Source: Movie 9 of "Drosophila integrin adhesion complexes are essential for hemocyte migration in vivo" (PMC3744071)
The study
The authors film hemocytes (immune cells) of the dorsal patches in living Drosophila pupae, and test what integrins and other adhesion-related proteins do in their migration and in their polarization towards laser wounds.

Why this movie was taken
It belongs to the wounding assay. Hemocytes express GFP (hmlΔ-GAL4, UAS-GFP; shown in grey) and, if this is Movie 9, RNAi against myospheroid, the main beta integrin subunit (the genotype is inferred from file order and is not printed). Both panels show one pupa about 3 h after pupa formation: left, before wounding (10 timepoints, clock 03:00 to 03:18); right, after wounding the dorsal epithelium with a pulsed UV laser (30 timepoints, 03:21 to 04:19). The clock appears to be hours:minutes after pupa formation; frames are 2 min apart. The panels appear to play one after the other. The ellipse in the right panel probably marks the wound. Confocal, 40× objective; scale bars 10 µm.

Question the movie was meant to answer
How do the shape, the direction of protrusions and the position of these hemocytes compare before and after a wound?

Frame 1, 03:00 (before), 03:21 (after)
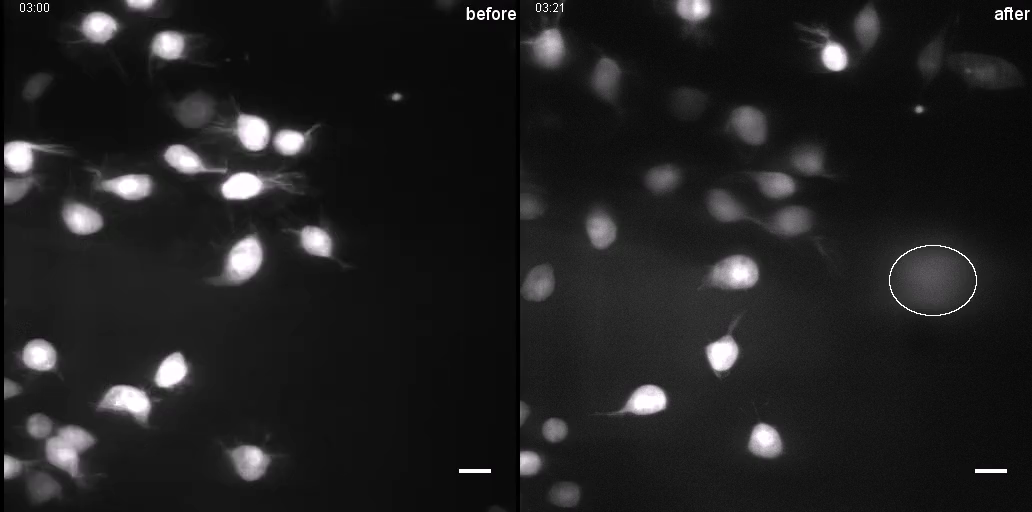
Hemocytes are Drosophila's macrophage-like blood cells, and at this stage those of the dorsal patches crawl beneath the epidermis. In other work, migrating hemocytes push out actin-rich protrusions, and integrins, αβ heterodimers coupled to actin through talin, grip the matrix so that actin polymerization and contraction become traction. Epithelial damage releases cues, with hydrogen peroxide required in embryos, and loss of the main β subunit impairs hemocyte migration to wounds in embryos and pupae [PMC4194352]. No genotype is printed, but this movie's place in the paper's series fits Movie 8, the y1 v1 control, better than the myospheroid knockdown. If so, the cells keep their integrins, and the scene shows how intact cells spread, sense a wound and move to it.

Before wounding, the GFP-filled hemocytes are compact, with bodies roughly 10 µm across, and extend thin, sometimes branched processes in varied directions. Thin lamellae between them could be too faint to see in cytoplasmic GFP. Some processes may be trailing tails, which a single frame cannot decide.

At 03:21 the cells remain rounded and share no orientation toward the marked site, where the diffuse glow, absent before wounding, is probably damaged tissue. One cell near it already points fine processes that way, but none has reached it. Many are dimmer and blurred, probably from a focus shift, so fewer visible processes need not mean retraction.

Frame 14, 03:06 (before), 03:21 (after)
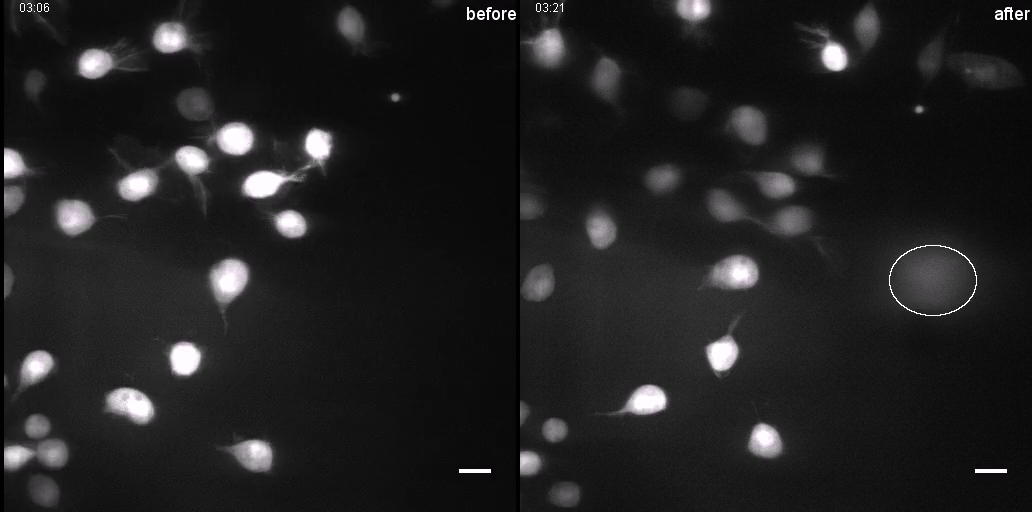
The unwounded hemocytes are motile but not coordinated: each moves in its own direction and repeatedly swaps its thin processes. Because neighbours diverge while a small bright speck stays put, this is crawling rather than drift. One cell at the cluster's outer edge extends a long process inward, then its body shifts that way by 03:06, about 10 µm in six minutes, as the process shortens. The cell beside it advances about 6 µm toward its branched fan, which narrows into a bundle. At least some processes therefore lead rather than trail, settling a question left open earlier. From 03:02 faint webs of membrane span the ribs of some fans, so the cells do form thin lamellae, just barely visible in cytoplasmic GFP. Other cells replace processes on different sides with little net movement, so protrusion does not always produce travel.

Probably a process grips, then actomyosin contraction pulls the body after it. If these are control cells, integrins are the likely grip, though nothing here reports adhesion directly.

The wounded panel has not advanced, so it says nothing new about the response.

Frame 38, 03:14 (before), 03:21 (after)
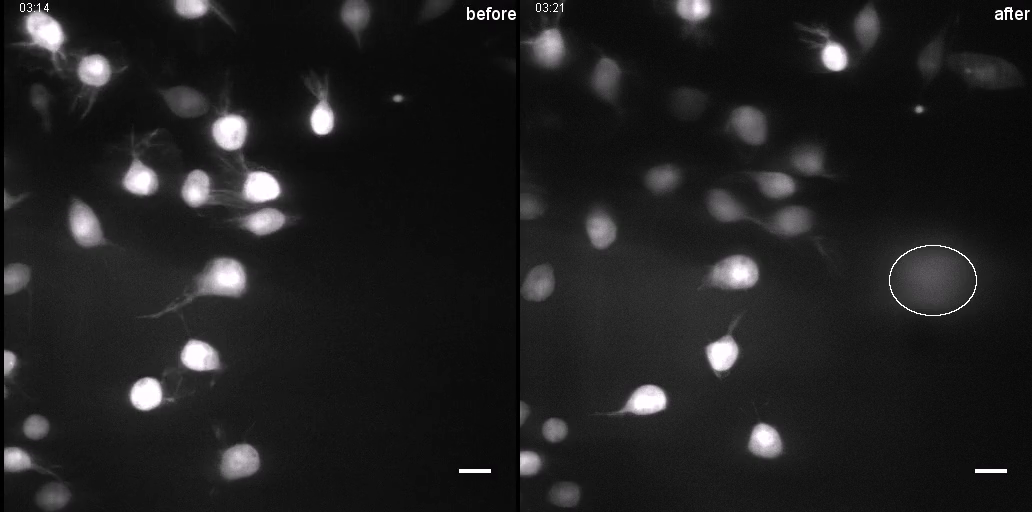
The unwounded hemocytes keep reassigning their front, and extending a process does not guarantee that the body will follow. One cell lengthens a downward process until its branched tip nears the neighbour below at 03:10. By 03:12 it has rounded up, and by 03:14 it extends a new branched process of about 20 µm on another side, its body almost where it began. Probably the first process never gripped firmly enough, or a competing protrusion took over; contact with the neighbour could also have triggered collapse.

An inner cell keeps a ribbed lamella on one side from 03:08 to 03:14, yet its body stays in place, so spreading a sheet does not by itself produce travel either.

Elsewhere traction succeeds. An isolated cell at the cluster's outer edge sends processes away from its earlier heading by 03:10, then its body follows about 12 µm in four minutes. Another inner cell moves about 9 µm along its process before that process gives way to parallel fibres pointing sideways, possibly shared with its neighbour.

These are bursts of crawling between long pauses. If the cells are controls, failed protrusions are part of their normal search and do not need an adhesion defect to explain them. The wounded panel is still at its first timepoint.

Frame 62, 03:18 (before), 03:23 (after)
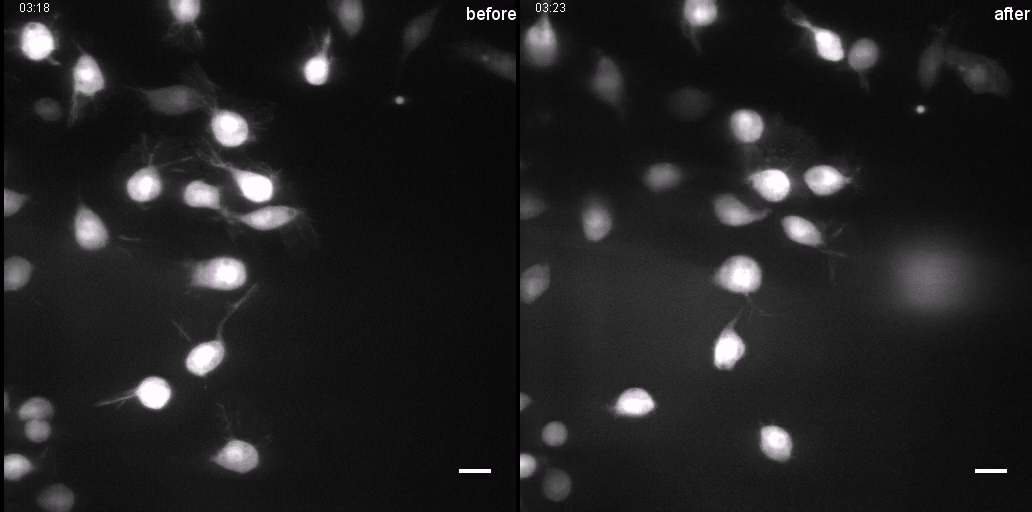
Before wounding, the hemocytes stay active and unaligned. The branched 20 µm process of the large central cell is gone by 03:16 with little body movement, while the isolated outer cell follows its leading process about 15 µm in four minutes, so extension alone does not predict travel. Ribbed lamellae are now plain beside several cells. By 03:18 one cell of the inner group spreads such a sheet about 14 µm toward the place that is then wounded, so its front faced that way before any damage.

Two minutes into the wounded recording, the cells show no common turn toward the damage. One cell facing the wound shifts roughly 8 µm, partly toward it, and bears short processes on that side. Its neighbour, the cell that had already pointed its sheet this way, advances about 4 µm with fine processes still pointing woundward. Yet a lower cell and an upper one move away along their existing processes. Probably old polarity persists while any wound cue is only starting to act. The cluster also sharpens, suggesting refocusing, so newly visible processes need not be new.

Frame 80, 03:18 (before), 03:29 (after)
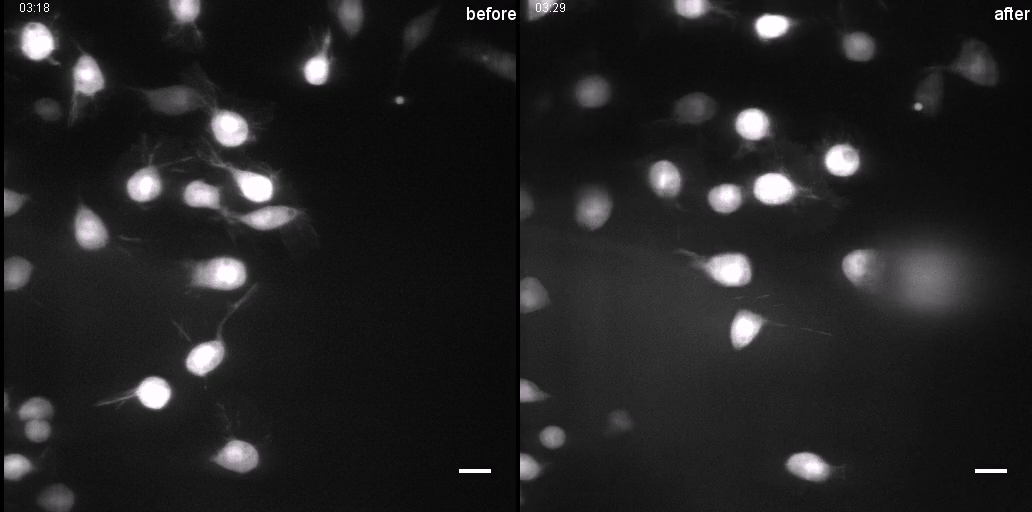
By 03:27 the first hemocyte has reached the edge of the wound's glow, but the rest of the population has not turned with it. This cell, which already faced that way before the damage, travels about 18 µm in four minutes behind short leading processes, then nearly stops at the edge. Because its front was set beforehand, probably a cue reinforced its existing heading, though a chance encounter remains possible with one cell.

The cell below the central one replaces its upward process with a fan on the wound-facing side, which narrows by 03:29 into a thread of about 20 µm, yet its body advances only about 8 µm, so reorientation outpaces traction. By 03:29 a bright inner cell also spreads a broad, faint, ribbed lamella that reaches toward the wound, while its body stays put. The central cell does the opposite, growing a branched process away from the wound while its body barely moves. An upper cell travels almost 20 µm away, and the nearest rounded neighbour also retreats slightly. Eight minutes in, any attraction is patchy and competes with spontaneous polarity.

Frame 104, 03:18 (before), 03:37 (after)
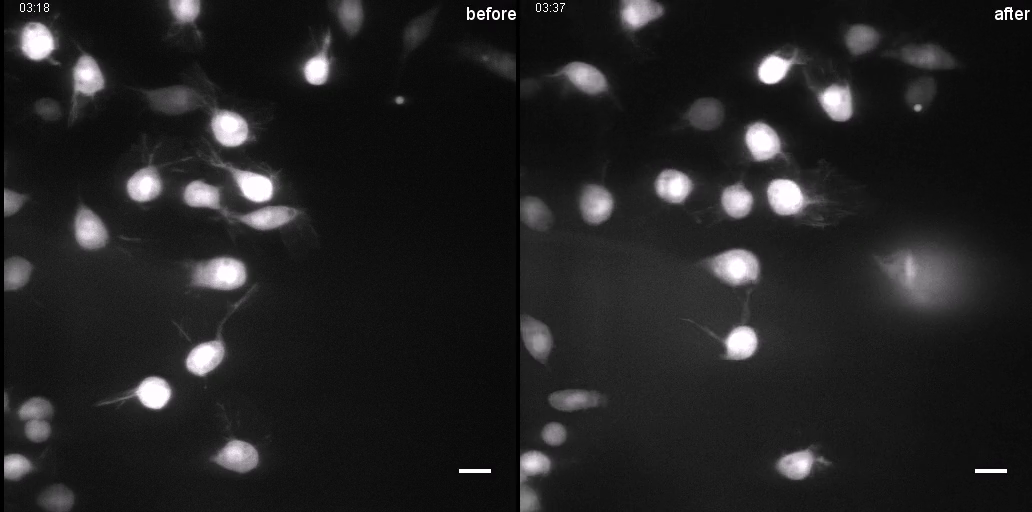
The first arriver is now entering the wound, while neighbours that protrude toward the damage still hardly move. Its rear inches forward until 03:33, then by 03:35 the cell becomes ragged with dark pockets, and by 03:37 it is a thin sheet with a bright ridge inside the glow. Its summed GFP falls by about half between 03:33 and 03:37, more than flattening alone should cause, so leakage from injury or a move out of the focal plane is at least as likely as spreading over damaged tissue. The pockets could be vacuoles or phagosomes.

The bright inner hemocyte keeps its broad, ribbed lamella, about 20 µm long, on the wound-facing side throughout, yet its body shifts only about 4 µm. It has a sensed direction without traction, either because adhesions under the sheet are immature or because its rear has not yet released. The lower cell loses its wound-facing thread and by 03:37 has processes on other sides, so its earlier reorientation did not last. The outer cell crawls steadily about 18 µm away, behind a thin process visible by 03:35. Sixteen minutes in, recruitment remains individual rather than collective.

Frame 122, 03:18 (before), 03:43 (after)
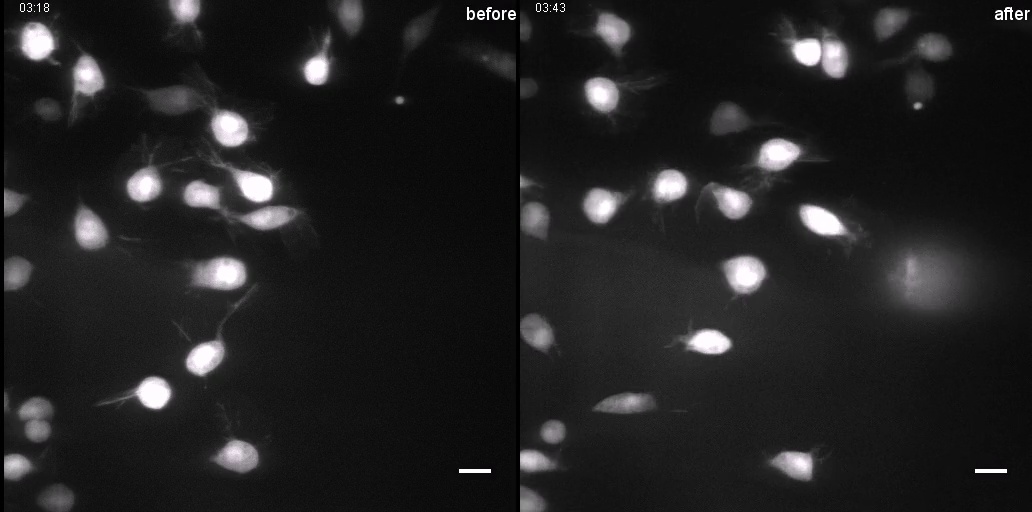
A second hemocyte is now heading for the wound, and its delay suggests that grip came after orientation. The inner cell with the wound-facing lamella gathers it into a tapered bundle by 03:39, then elongates along that axis, its body advancing about 13 µm by 03:43, fastest between 03:39 and 03:41. So the missing traction was a lag of roughly ten minutes, not a lasting failure. Probably the bundled front anchored better and let contractility pull the body.

Others still choose separately. The cell above it shifts about 7 µm roughly woundward with processes on several sides, and a flat, elongated cell at the far side of the group crawls about 17 µm in six minutes on a nearly straight line that brings it closer to the wound. The lower cell follows its process about 10 µm away, and the small inner cell extends a curling process away with little travel. Two upper cells meet and overlap at 03:41, then sit side by side farther from the damage.

The first arriver's ridge stays in the wound, but its sheet fades, from further thinning, defocus or damage.

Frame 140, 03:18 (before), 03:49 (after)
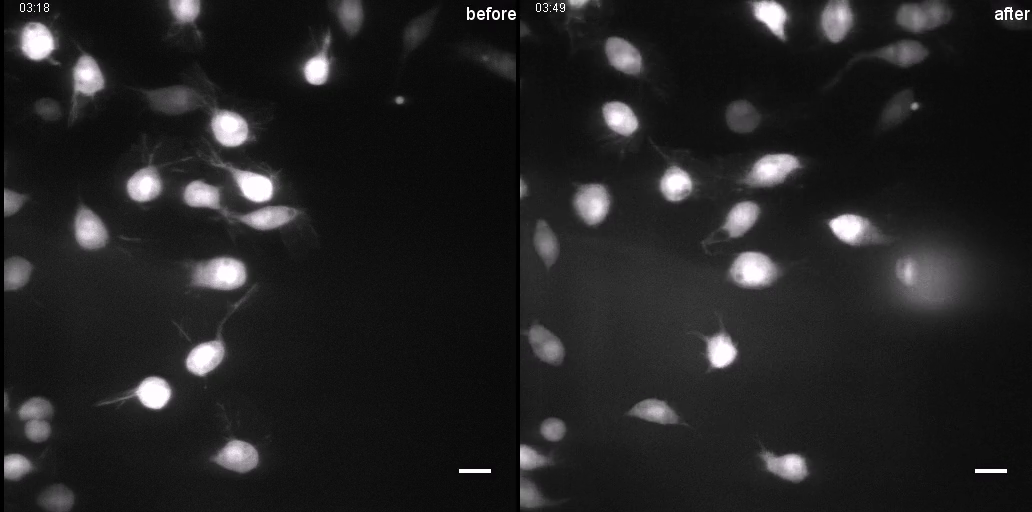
The second hemocyte is closing on the wound by steady crawling: its body gains about 9 µm behind a persistent front, and by 03:49 its tip reaches the edge of the glow as its stretched rear shortens. Probably the front stays anchored while contractility retracts the tail. The first arriver's remnant persists as a brighter, more compact ridge, so its earlier fading was not complete loss.

Several cells on the far side of the group now shift 8 to 10 µm partly woundward, a hint of a wider response, but the small inner cell extends a looped process away and the lower cell rounds up with little travel.

The two upper cells that met have parted, one moving about 9 µm by 03:45, which resembles the contact repulsion known in embryonic hemocytes [PMC4398973].

A cell far from the damage shows a large dark pocket at 03:47 that shrinks by 03:49, perhaps a macropinosome or a folded sheet. Such pockets therefore need not mean debris uptake, which weakens that reading of the first arriver.

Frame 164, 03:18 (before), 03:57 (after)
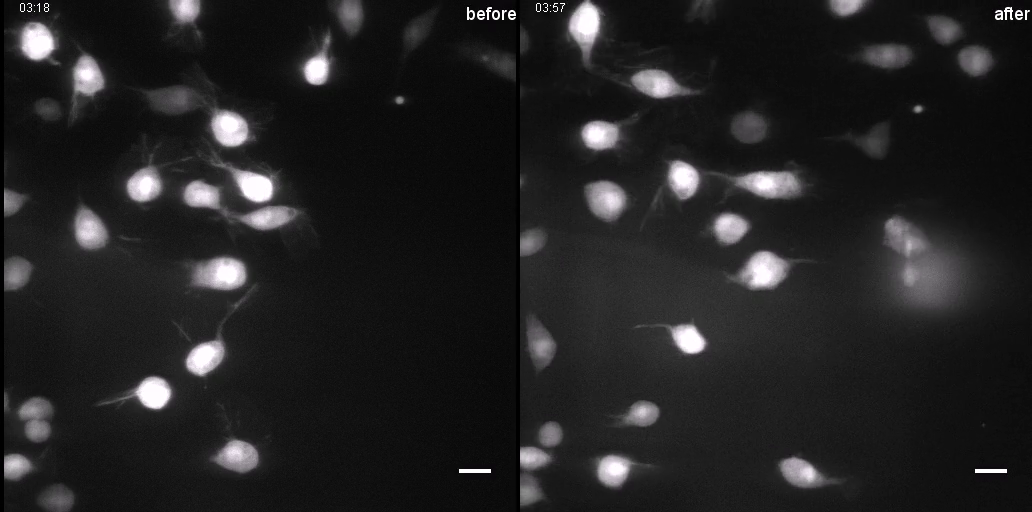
The second hemocyte reaches the wound and changes as the first did: it advances about 17 µm, slows by 03:57, and turns from a bright, compact body into a dim, ragged sheet overlapping the glow and touching or overlying the first arriver. The repeat suggests that arriving cells flatten over damaged tissue or dip to another depth there, though loss of cytoplasmic GFP from injury would look similar.

The central hemocyte now holds a thin process of about 12 µm toward the wound from 03:51 onward, reversing its earlier outward branch, but its body gains only about 3 µm. The cell above it elongates toward the wound by 03:57, also with little travel. Both probably show the same lag between orientation and traction.

Recruitment is still selective. An upper cell crawls about 13 µm partly woundward, while the lower cell polarizes away and follows its lengthening process about 11 µm. The small inner cell withdraws its looped process and rounds up.

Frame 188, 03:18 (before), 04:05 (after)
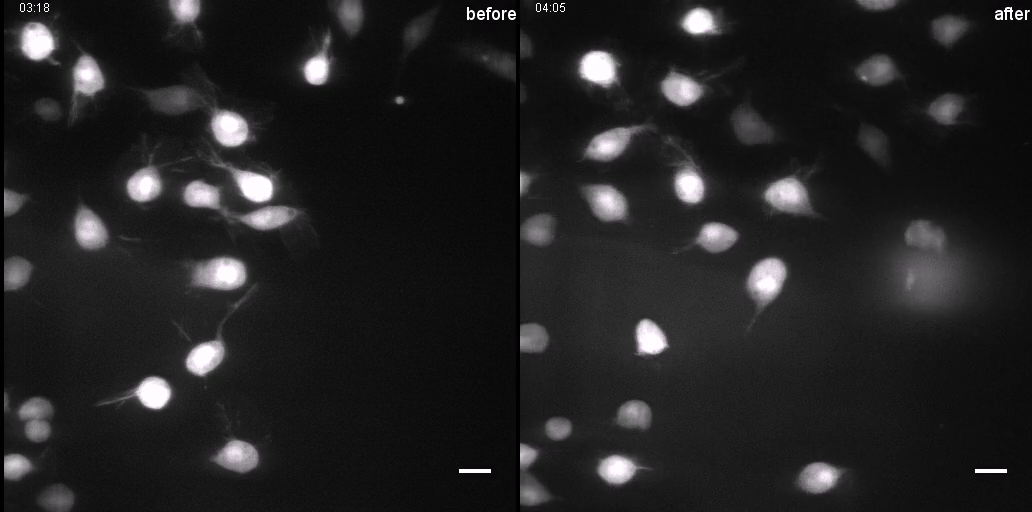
Cells at the wound stay there, but orientation among the others remains unstable. The central hemocyte withdraws its wound-facing process by 03:59 and grows another of about 11 µm on a different side by 04:05, its body barely moving. I earlier read its wound-facing process as the start of delayed traction; for this cell that was wrong. The elongated cell above it does gain about 7 µm, mainly by drawing in its rear, then spreads branches over several sides.

The lower cell separates the two steps clearly: it jumps about 10 µm away in two minutes as one process shortens, then extends and withdraws a second that its body does not follow. Grip, not extension, probably limits travel.

An upper cell crawls about 18 µm woundward, slowing by 04:05, so response may still be broadening. The long-stationary speck vanishes by 04:03, just as this cell stops about 9 µm short and spreads fine processes around the spot; a similar point then appears on a different neighbour. One of them has probably engulfed the speck, but the transfer itself is not visible.

In the wound, the second arriver becomes a more compact, lobed body, while the first dwindles to a faint streak.

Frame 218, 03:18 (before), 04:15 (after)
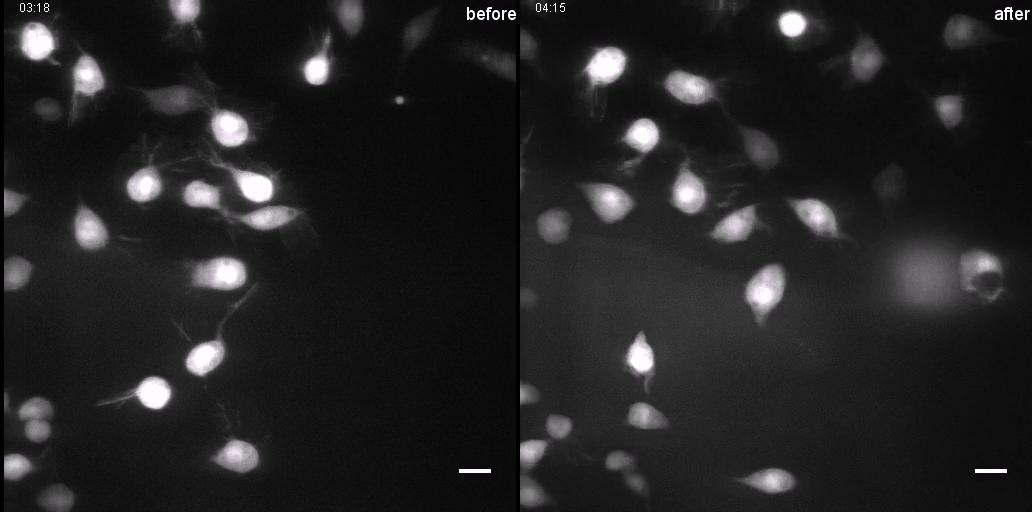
The wound does not hold the cells that reach it. The second arriver stretches around the damaged edge by 04:07, then emerges on the far side, its centre about 20 µm along by 04:15. My claim that cells stay at the wound was wrong, for this cell at least. From 04:11 it curves around a large, lasting dark pocket, now about 8 µm wide. This is probably a phagosome or debris it is wrapping, though a fold could look the same. Its renewed brightness and movement argue that its earlier dimness was not lethal leakage. The first arriver's streak is gone by 04:13, its fate unknown.

Wound-facing polarity spreads among nearby cells. The cell above the central one prunes its branches to one leading point and gains about 11 µm. The small inner cell swaps its outward process for a wound-facing one by 04:09, then gains about 7 µm. A dim upper cell moves about 13 µm woundward. The central cell barely moves, and the lower cell still heads away, so the bias remains partial.

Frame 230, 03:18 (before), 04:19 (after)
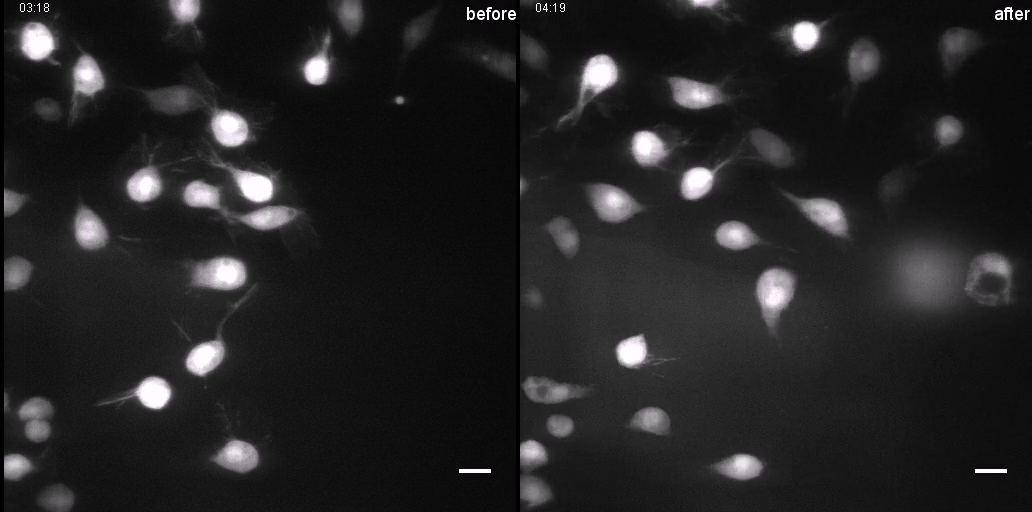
An hour after wounding, hemocytes nearest the damage still bias their protrusions toward it, but travel remains slow and uneven. The cell above the central one gains only about 3 µm woundward, drawing out a thin tail as if its rear grips longer than its front advances. Its smaller neighbour swaps an outward process for a fine one aimed at the wound, with little travel. A cell on the wound's other flank moves about 7 µm closer. Others disagree: the central cell lengthens a process to one side, one swings a 15 to 17 µm process to a new direction within two minutes, and a far lower cell crawls about 10 µm away.

Beyond the glow, the second arriver now encircles its dark pocket as a ring, which favours a large vacuole or engulfed debris over a fold. A faint streak returns at the first arriver's place at 04:17 and is lost again at 04:19, so some remnant probably lies near the edge of focus.

The response is thus a weak bias spread over many cells rather than a rush: only two cells visibly reached the wound. If these are control cells, such partial recruitment within an hour is what intact integrins give here, and this movie cannot show what their loss would change.

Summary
Hemocytes crawl by extending actin-rich processes and thin lamellae that grip their surroundings, then pulling the body after them; integrins normally link matrix to actin. By its place in the paper's series this is more probably Movie 8, the y1 v1 control, than the myospheroid knockdown, so the grip is probably intact. Before wounding (03:00 to 03:18), compact cells repeatedly changed front and crawled in unrelated directions in bursts of about 10 to 15 µm. Not every process or sheet led to travel.

After wounding, the group did not turn together. One cell whose front already faced the site at 03:18 reached the edge of the glow by 03:27 and became a thin sheet there by 03:37, losing about half its signal. A second spread a wound-facing lamella from 03:29, started crawling after 03:37 and reached the wound by 03:57. It then moved through and by 04:19 formed a ring around a dark pocket beyond the glow; the first had almost faded from view by 04:13. From about 04:07 more nearby cells pointed woundward, but others headed elsewhere. Probably a wound cue biased protrusion, while grip limited how often bodies followed.

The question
Largely. Shape changed little in most cells: compact bodies with thin processes and faint sheets persist from 03:00 to 04:19, except for the two cells that changed at the wound (03:37, 03:57). Protrusions were unaligned before wounding and showed no common turn at 03:23; later, a subset near the damage pointed toward it (03:43, 04:19), often unstably. Position shifted modestly. Before wounding, tracked cells made no net approach to the site; afterwards they gained on average about 0.5 µm per 2 min, and about 65% of clear steps led toward it, against half before. Only two cells visibly reached it, and the second passed beyond. The same tracks drift as strongly toward cell-free tissue elsewhere on that side, so spreading into empty space may contribute. In other work, loss of integrin complex components slows hemocytes but leaves their turning toward wounds intact [PMC4194352]; this single movie, probably a control, cannot test that.

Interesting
1. Orientation can precede travel. The second arriver held its lamella for about ten minutes before crawling, whereas the central cell withdrew its wound-facing process by 03:59 with little travel. Adhesion maturation may be the slow step. Moderately sure of the lag, unsure of its cause. Image talin and F-actin reporters in control and integrin-depleted cells, measuring delay from protrusion to body movement.

2. The second arriver passed through the wound and encircled a pocket about 8 µm wide (04:11 to 04:19). It could have engulfed debris, as pupal hemocytes do at wounds [PMC6101747], and lost interest in the wound, or formed a vacuole. Fairly sure of the ring, unsure of its content. Use z-stacks with labelled epithelium, a phosphoinositide probe and an acidification reporter.

3. Two upper cells met at 03:41 and parted by 03:45, possibly contact repulsion, which could compete with wound attraction. Low confidence from one pair. Compare velocity changes after many collisions with those of non-colliding cells, before and after wounding.

